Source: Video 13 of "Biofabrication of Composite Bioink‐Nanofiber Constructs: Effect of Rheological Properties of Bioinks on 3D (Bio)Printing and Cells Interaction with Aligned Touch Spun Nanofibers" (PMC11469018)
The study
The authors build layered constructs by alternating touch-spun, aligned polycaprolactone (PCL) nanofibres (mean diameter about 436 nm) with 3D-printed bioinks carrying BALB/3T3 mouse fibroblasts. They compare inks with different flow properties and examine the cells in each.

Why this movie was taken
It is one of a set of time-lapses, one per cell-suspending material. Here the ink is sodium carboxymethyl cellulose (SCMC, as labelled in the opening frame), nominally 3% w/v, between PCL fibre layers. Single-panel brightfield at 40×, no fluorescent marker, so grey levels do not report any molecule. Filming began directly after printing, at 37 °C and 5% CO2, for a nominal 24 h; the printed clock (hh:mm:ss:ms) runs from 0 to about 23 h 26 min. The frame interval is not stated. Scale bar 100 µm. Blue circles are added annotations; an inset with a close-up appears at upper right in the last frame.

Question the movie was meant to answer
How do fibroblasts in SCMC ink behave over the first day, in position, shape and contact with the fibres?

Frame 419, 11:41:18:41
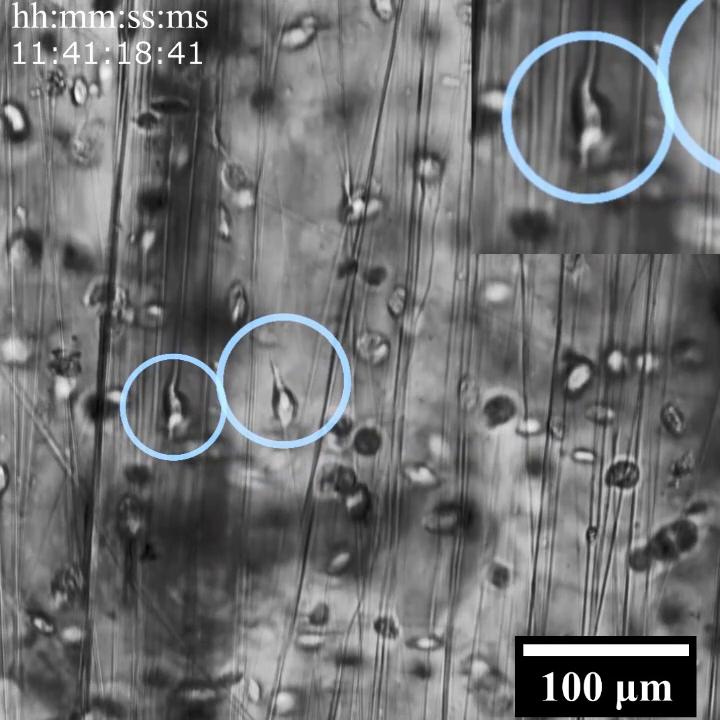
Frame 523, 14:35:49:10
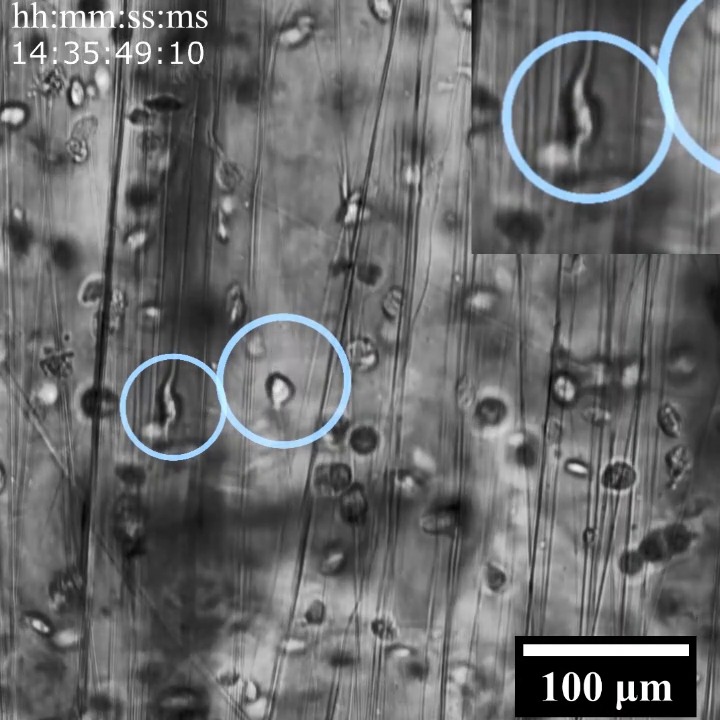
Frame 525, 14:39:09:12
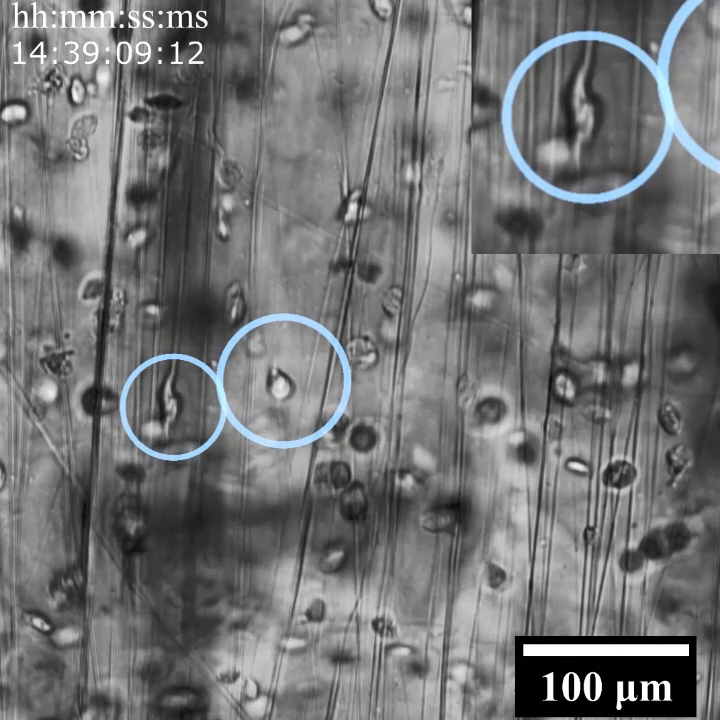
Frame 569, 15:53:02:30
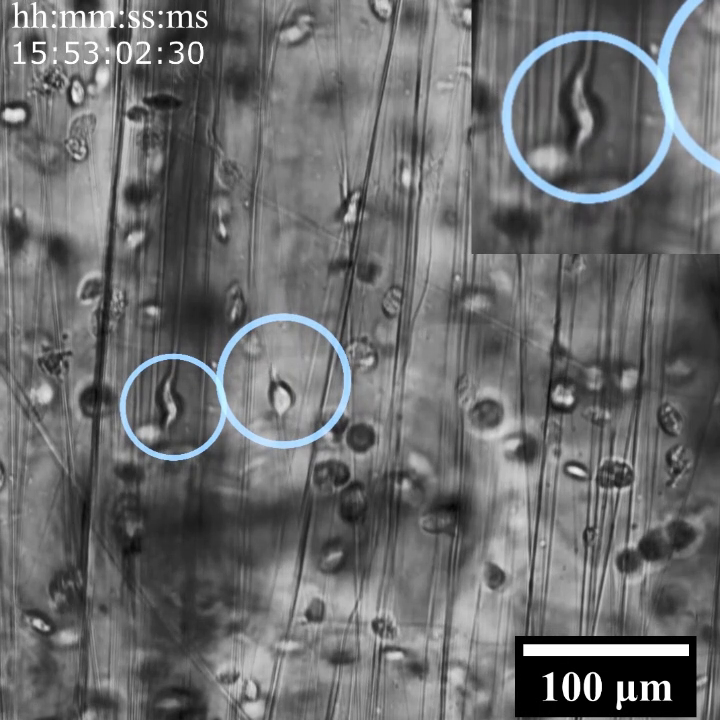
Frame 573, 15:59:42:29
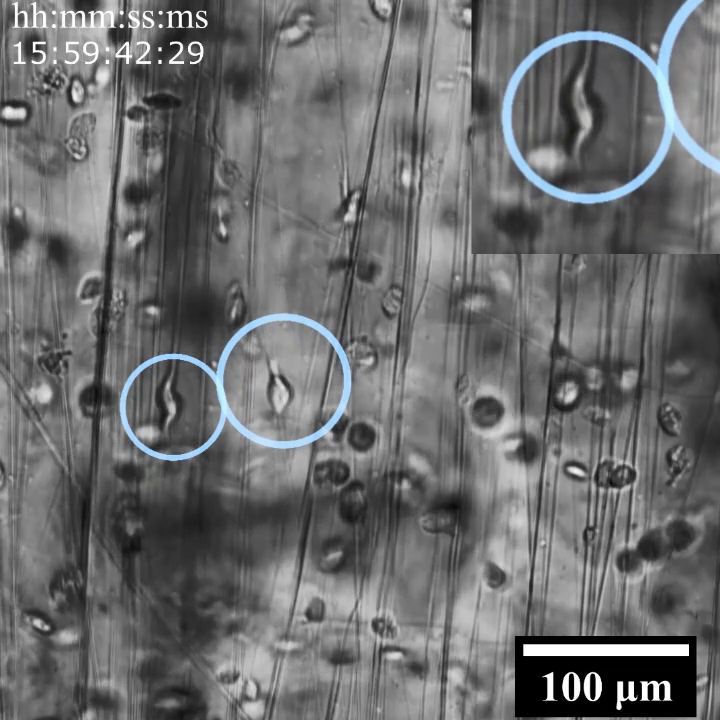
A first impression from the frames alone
One fibroblast shuttles back and forth along one track for about 11 hours with little net progress. In the frames, the cell alternates between spindle, teardrop and compact shapes and reverses repeatedly: up about 35 µm by 13:39, back 25-30 µm by 14:36, then further reversals, some less than an hour apart. Neighbours creep only a few micrometres, so drift does not explain it. In other work, cells confined to one-dimensional lines can oscillate when two competing fronts share limited polarity machinery. My inference is that weak grip in SCMC next to a fibre produces a similar unstable polarity. It is unusual because a fibre is normally expected to favour persistent guided migration.

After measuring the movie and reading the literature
One fibroblast jerks back and forth among fibres
In a thick cellulose gel, one mouse fibroblast lying among thin plastic fibres kept moving up and down the same short stretch for almost 12 hours, in irregular jerks and not like a clock.

The first reader saw one fibroblast in SCMC ink moving to and fro along the fibres for some 11 hours. It is there. Tracked every 3.4 minutes from frame 419 to 839, it stayed within 67 µm, travelled about 360 µm along that line and ended 27-29 µm below its start. The field drifted at most 3.4 µm, and patches beside the cell moved at most 0.24 µm during its jumps. The first climb was 30 µm, not 35; the fall by 14:36 was 18 µm, reaching 33 µm an hour later. This is one cell: the other circled fibroblast stretched but stayed in place.

It is not a demonstrable rhythm. Reversals over 8 µm came 0.17 to 2.1 hours apart, and neither autocorrelation (p=0.26) nor spectrum (p=0.76) exceeded random walks built from its own steps. With nine turns, that weakens the oscillator idea without excluding polarity switching.

The motion is jerky. The cell draws out and then rounds up several micrometres away within one interval. In 15 of 19 large jumps it shortened, by 8 µm on average, against a slight lengthening in steps from matched starting lengths. The trailing tip moved more than the leading one in 15 of 18. But the clean picture of one end letting go while the other holds fits only 9 of 19, three jumps lengthened the cell, and a rule that the body springs toward its longer process failed: 9 of 10 downward jumps but 3 of 9 upward. Stretch and abrupt retraction are seen; release of an adhesion is inferred, and active retraction after a polarity switch would look much the same.

The source paper partly covers this. Fig. 7b circles the same cell in four stills. The text says some SCMC cells elongate and travel about a cell length, media cells snap back and forth, and viscosity still lets fibroblasts "oscillate on the same spot". Tracks are plotted for media only; Fig. 6 and Figs S26-S27 show fixed-cell alignment.

Nor is reversal on a fibre unusual. Glioma cells on 400 nm fibres reverse after 21-31 minutes on average; a review describes oscillatory states, spontaneous reversals and stick-slip in one dimension; NIH3T3 cells in fibre matrices stretch, lose adhesion and recoil in either direction.

Whether weak grip in SCMC matters cannot be tested: none of three other movies gave a usable single-cell track. It is a real, well-resolved single example of a known behaviour, of modest interest.

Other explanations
1. Regular polarity oscillator (two fronts sharing Rac/PI3K machinery): 0.08. Against: no period (p=0.26, 0.76). The test is weak, with 9 turns in one cell.
2. Random polarity switching with active retraction of the losing end, without adhesion failure: 0.2. For: random-walk statistics; only 9 of 19 jumps show the clean release pattern. Brightfield cannot separate this from stick-slip.
3. Slingshot recoil of a stretched fibre (PMC6414652): 0.05. Against: adjacent patches move at most 0.24 µm at the jumps. A single thin fibre could be missed.
4. Passive rolling, tipping or gel flow: 0.05. Against: still neighbours and active elongation. Tipping may contribute to rounded views (frames 583-587).
5. Drift, refocus, tracking or annotation artefact: 0.02.
SCMC-specific weak grip as the cause behind any of these: cannot tell; 0 matched cells in other inks.

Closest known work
Nearest: PMC5809563 (opened by keyword): U251 glioma cells on suspended 400 nm nanofibres reverse direction, with persistence 21 min on single and 31 min on parallel fibres; its model includes protrusion failure displacing the cell. Differs: tumour cell, no viscous ink. What is left as new is only a fibroblast example in SCMC ink.
PMC11062138 (opened by keyword): review of 1D-lane migration; oscillatory states, spontaneous reversals, clutch stick-slip. Differs: mainly MDA-MB-231 on flat lanes; the fibroblast work it cites (Hennig 2020) was not opened.
PMC6414652 (opened by keyword): NIH3T3 in aligned fibre matrices; stretch, adhesion failure, recoil in either direction for cells with extensions at both ends. Differs: matrix recoil, not seen here.
Abstract openings only: PMC10014943 (Rac-Rho-paxillin oscillations), PMC9982589 (single suspended fibres).

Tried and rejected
Periodicity: not found. Field drift and local fibre recoil: not seen at jumps. Body springs toward the longer process: not supported, up and down jumps disagree. First shortening estimate biased and replaced. Media-movie kymographs: too crowded to score. Activity maps across inks: dominated by focus and fibre movement.

